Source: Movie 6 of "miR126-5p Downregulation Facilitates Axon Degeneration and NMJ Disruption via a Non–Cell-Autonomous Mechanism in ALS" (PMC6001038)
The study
The authors grow mouse muscle cells and motor neurons in two connected compartments of a microfluidic chamber, and test how muscle carrying ALS-linked mutations, and microRNAs expressed in that muscle, affect motor axons and the contraction of innervated muscle cells.

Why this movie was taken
It is an example recording from the contraction assay. It shows a primary myocyte from adult SOD1 G93A mice (an ALS model), made to express miR142, the control microRNA. The paper describes the cell as innervated, by axons from a mouse spinal cord explant in the opposite compartment. A companion movie shows a SOD1 G93A myocyte expressing miR126-5p. Imaging is transmitted light (bright-field), single panel, with no fluorescent marker shown. According to the methods, such movies were taken with a 20x objective about 7 days after coculturing began, at about 33 frames per second. The printed clock runs from 0.00 to 22.65 s; about half of the file's frames appear to be duplicates. Scale bar 25 µm.

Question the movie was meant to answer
Does this myocyte move or contract during the recording, and if so, with what pattern over time?

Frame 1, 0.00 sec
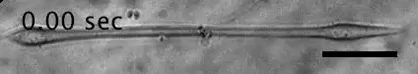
The system is one skeletal muscle cell, a primary SOD1 G93A myocyte that has elongated into a thin, spindle-like fibre roughly 130 µm long. Its narrow shaft links two swellings near the ends, which probably house nuclei and surrounding cytoplasm, and its tapered tips probably anchor it to the substrate. Bright-field contrast shows the cell's outline but not its sarcomeres or synapses. A faint, thin line runs obliquely to the shaft near the mid-shaft granules and could be a neurite, but nothing here identifies it as an axon, so innervation rests on the authors' description.

In working nerve-muscle contacts, a motor axon releases acetylcholine, receptors depolarise the muscle membrane, and the resulting action potential triggers calcium release from the sarcoplasmic reticulum. Calcium lets myosin pull on actin, and the cell shortens for a fraction of a second before calcium is pumped back. Cultured myotubes can also twitch spontaneously without neurons, as rat myotubes do (PMC5095645), so movement alone would not prove a neural command.

The recording asks whether this ALS-model muscle, carrying only the control miR142, still contracts, and how often. In this frame the shaft is nearly straight and smooth, without kinks or bunching, which fits a cell held at resting length under slight tension. A single image cannot separate rest from sustained contraction; displacement of the swellings, or of the granules lying along mid-shaft, would reveal shortening.

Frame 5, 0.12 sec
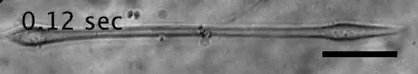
The myocyte stays mechanically quiet over these first 0.12 s: both swellings, the tapered tips and the granules at mid-shaft hold their positions, and the shaft neither shortens nor thickens. No twitch begins or ends here.

In skeletal muscle generally, a single twitch develops and relaxes over roughly tens to a few hundred milliseconds, so a contraction starting in this window should already have pulled the swellings or granules along the fibre. The stillness therefore suggests that no effective action potential and calcium release occurred, with myosin probably held off actin by the troponin–tropomyosin block. A steady contracture would look equally still, although the smooth, extended shape makes rest more likely.

So short a pause says nothing yet about the effect of SOD1 G93A or about innervation, because even a healthy, innervated myocyte rests between twitches.

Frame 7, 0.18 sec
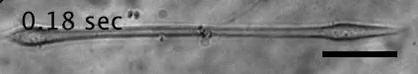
The myocyte remains at rest through 0.18 s: its two swellings, tapered tips and mid-shaft granules keep the same positions, and the shaft's edges beside the swelling nearest the clock have not shifted or thickened. No shortening begins in these 0.06 s, so the quiet period simply lengthens.

Because a twitch takes time to build after the membrane fires, an action potential in the last few milliseconds could still be mechanically silent here; an earlier one strong enough to move the cell should already show. Bright-field reports only movement, so it would also miss subthreshold synaptic potentials, small calcium releases, or force too weak to stretch the cell's attachments. Less than a fifth of a second of stillness cannot distinguish a pause between twitches from a muscle cell that is not being driven or cannot respond.

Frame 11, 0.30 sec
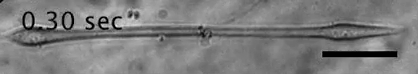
The myocyte is still mechanically silent at 0.30 s: both swellings, the tips and the mid-shaft granules stay in place, and nothing moves and returns within the interval.

The quiet period is now about as long as a whole fast twitch, so the cell is not contracting rhythmically at several beats per second, at least over this stretch. An unfused tetanus, in which closely spaced action potentials make force ripple, is also unlikely, because the shaft and granules show no visible tremor. The simplest reading remains a relaxed fibre, with cytosolic calcium probably kept low by the sarcoplasmic reticulum pumps. Slower or irregular twitching, with pauses of a second or more, remains fully possible. The stillness does not show whether the axons are silent, transmission is failing, or the muscle itself cannot respond.

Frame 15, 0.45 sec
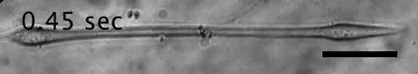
The myocyte did not visibly contract between 0.30 and 0.45 s: its two swellings, tapered tips and mid-shaft granules hold their places, including partway through the interval, and the shaft neither shortens nor bends.

The quiet period now spans nearly half a second, so regular twitching faster than about two per second is unlikely over this stretch, though slower or irregular firing is still open. The cell also shows no gradual lengthening, so there is no sign that it is still relaxing from a twitch just before the recording began. It most likely sits at resting length with its contractile filaments largely disengaged, although a constant low tension balanced by its attachments would look the same. Nothing here separates silent axons from failed transmission or unresponsive muscle.

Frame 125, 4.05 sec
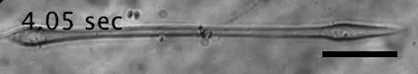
The myocyte stays mechanically silent through the 3.6 s from 0.45 to 4.05 s. Its swellings, tapered tips and mid-shaft granules hold their places, the distance between the two swellings changes by less than about 0.1 µm, and the shaft neither bends, thickens nor recoils.

With positions followed at least every 0.1 s or so, the quiet is continuous, not a pause between samples. That rules out visible twitching at once per second or faster over this stretch, and makes even one ordinary whole-cell twitch unlikely. The unchanged length also argues against a slowly developing contracture or a slipping attachment, since either should have drawn the swellings together or moved the granules over seconds. The cell is probably relaxed, with calcium held in the sarcoplasmic reticulum and few cross-bridges attached.

Stillness still cannot distinguish silent axons or failed transmission from weak excitation–contraction coupling in the SOD1 G93A muscle, and calcium releases too small to move the cell would not show.

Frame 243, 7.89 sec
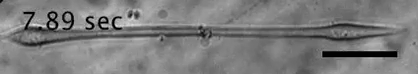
The myocyte shows no contraction between 4.05 and 7.89 s: its swellings, tapered tips and mid-shaft granules hold their positions throughout, the two swellings keep their distance to within about 0.1 µm, and the shaft keeps its thickness.

The quiet now runs unbroken for nearly 8 s. A rhythm of once every second or every few seconds should have shown by now, so this cell is either firing very rarely or not contracting at all. It is not recovering from earlier activity either, because its length does not creep back toward a longer resting value.

The muscle is probably relaxed, and its intact outline gives no sign of hypercontraction or acute collapse. That fits a cell receiving too little effective synaptic drive, but also one with impaired excitability or calcium release; without stimulating the axons or muscle directly, stillness cannot tell these apart.

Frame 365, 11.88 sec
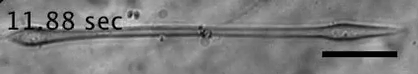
The myocyte still shows no contraction from 7.89 to 11.88 s: its swellings, tapered tips and mid-shaft granules stay in place throughout, and the shaft keeps its length and thickness. The fine granules inside the swellings also hold their pattern apart from image noise, so there is no sign of a local contraction confined to one end.

The quiet is now nearly 12 s long without a break, which argues against rhythmic twitching even at one beat every few seconds. It also argues against slow shortening or yielding attachments. A fibre whose sarcomeres pulled against fixed ends could keep its overall length, but the mid-shaft granules would then be expected to shift as one region stretched another, and they do not. The fibre is probably relaxed at low cytosolic calcium; whether it lacks synaptic drive or fails to respond to it remains unresolved.

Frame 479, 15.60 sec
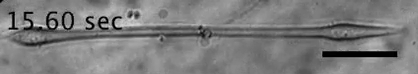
The myocyte remains mechanically silent from 11.88 to 15.60 s: its swellings, tapered tips and mid-shaft granules hold their positions throughout, the shaft keeps its length and thickness, and no part of the fibre moves and returns.

The unbroken quiet now exceeds 15 s, so a slow regular rhythm of one twitch every two to four seconds is excluded along with faster ones. Only very rare contractions, or movements below about 0.1 µm, would remain compatible with the record so far.

The unchanged resting length again suggests low cytosolic calcium and few attached cross-bridges, with no sign of contracture building up. Sparse synaptic drive, failed transmission and poor excitation–contraction coupling all remain possible, and one miR142 control cell cannot show whether SOD1 G93A is the cause.

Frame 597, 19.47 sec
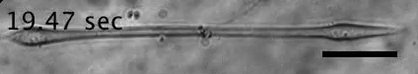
The myocyte is still not contracting from 15.60 to 19.47 s: its swellings, tapered tips and mid-shaft granules hold their positions throughout, and the shaft neither shortens, thickens nor bends. No single or repeating motion is visible.

The stillness covers both kinds of activity that could move this cell. In other cultures, rat myotubes contract spontaneously without neurons (PMC5095645), whereas human myotubes typically stay still until spinal cord explants innervate them, and then begin to contract after about 7–10 days (PMC7909653). How much a mouse myocyte should move on its own is therefore uncertain, but neither nerve-driven nor self-generated contraction appears over these 19 s.

This could reflect silent or immature nerve input, low membrane excitability, weak calcium release or immature contractile machinery, and the movie cannot choose among these.

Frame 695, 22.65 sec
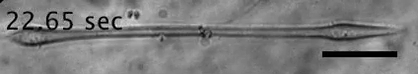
The myocyte ends the recording as it began, uncontracted: from 19.47 to 22.65 s its swellings, tapered tips and mid-shaft granules keep their positions, and the shaft does not shorten, thicken or recoil.

The answer is therefore no visible contraction at any point in the 22.65 s. The distance between the two swellings never changes by more than about 0.1 µm, less than a thousandth of the cell's length, and it shows no slow trend. The intact, extended outline fits a fibre at rest, probably with low cytosolic calcium, rather than one in contracture or dying. Contractions rarer than the recording is long, or too small to move the cell, cannot be excluded.

If the cell is innervated as described, axon contact alone was not enough to make it move here. The axons may be silent, transmission may fail, or the muscle may not convert excitation into force. Axon or direct muscle stimulation, with calcium imaging, could separate these. Attributing the stillness to SOD1 G93A or a lack of miR126-5p needs wild-type and miR126-5p cells counted across many recordings.

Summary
In working innervated muscle, acetylcholine from a motor axon depolarises the fibre, the sarcoplasmic reticulum releases calcium, and myosin pulls on actin until calcium is pumped back. This primary SOD1 G93A myocyte, carrying the control miR142, showed no such contraction. It is a slender fibre about 130 µm long with a swelling near each end. It was already extended and still at 0.00 s and stayed so, without a break, to 22.65 s. The distance between its swellings never changed by more than about 0.1 µm, and the shaft's edges and the mid-shaft granules kept their places. The fibre neither shortened progressively nor lost its attachments. It was most likely relaxed at low cytosolic calcium, although a constant low tension would look the same.

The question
No, the myocyte does not visibly move or contract, so there is no temporal pattern beyond continuous quiet. The movie answers this clearly for this cell, because the swellings, shaft and granules can be followed at intervals shorter than about 0.1 s through the whole recording. The companion SOD1 G93A myocyte expressing miR126-5p shows what contraction looks like in this assay: in about 33 s its edge makes at least about 100 brief displacements of about 0.4 µm, grouped in bursts with pauses between them. Here the shaft moves sideways by no more than about 0.02 µm, which is image noise. Movement smaller than about 0.1 µm along the fibre, or contractions rarer than once in the recording, are not excluded. Why the cell is still is not answered: innervation is not identifiable, and one cell of each kind cannot assign the cause to SOD1 G93A or to missing miR126-5p.

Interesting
First, the shaft is only about 3 µm wide, and the wider cytoplasm, probably with the nuclei, lies at the ends. This could mean an immature or thinned fibre with too few myofibrils to move its attachments. I am moderately sure of the shape and unsure of the cause; staining for nuclei, myosin heavy chain and α-actinin, plus direct electrical stimulation, would test it.

Second, the granules at mid-shaft stay fixed to the cell throughout. They could be adherent debris, blebs or remnants of axon contacts. Similar round bodies lie off the cell nearby, which slightly favours debris. I have low confidence in any of these; neurofilament, synaptic vesicle and α-bungarotoxin labelling would show whether a synapse lies there.

Third, a faint, thin line runs obliquely to the shaft and reaches its edge close to these granules, and it keeps its course throughout. It may be a neurite touching or crossing the cell, or a feature of the substrate. Confidence is very low; focusing through the culture with labelled axons, then stimulating them during muscle calcium imaging, would decide. Timing may matter too: in another spinal cord co-culture, with human myotubes, contractions began only after about 7–10 days (PMC7909653), so about 7 days here could be early for effective nerve drive.

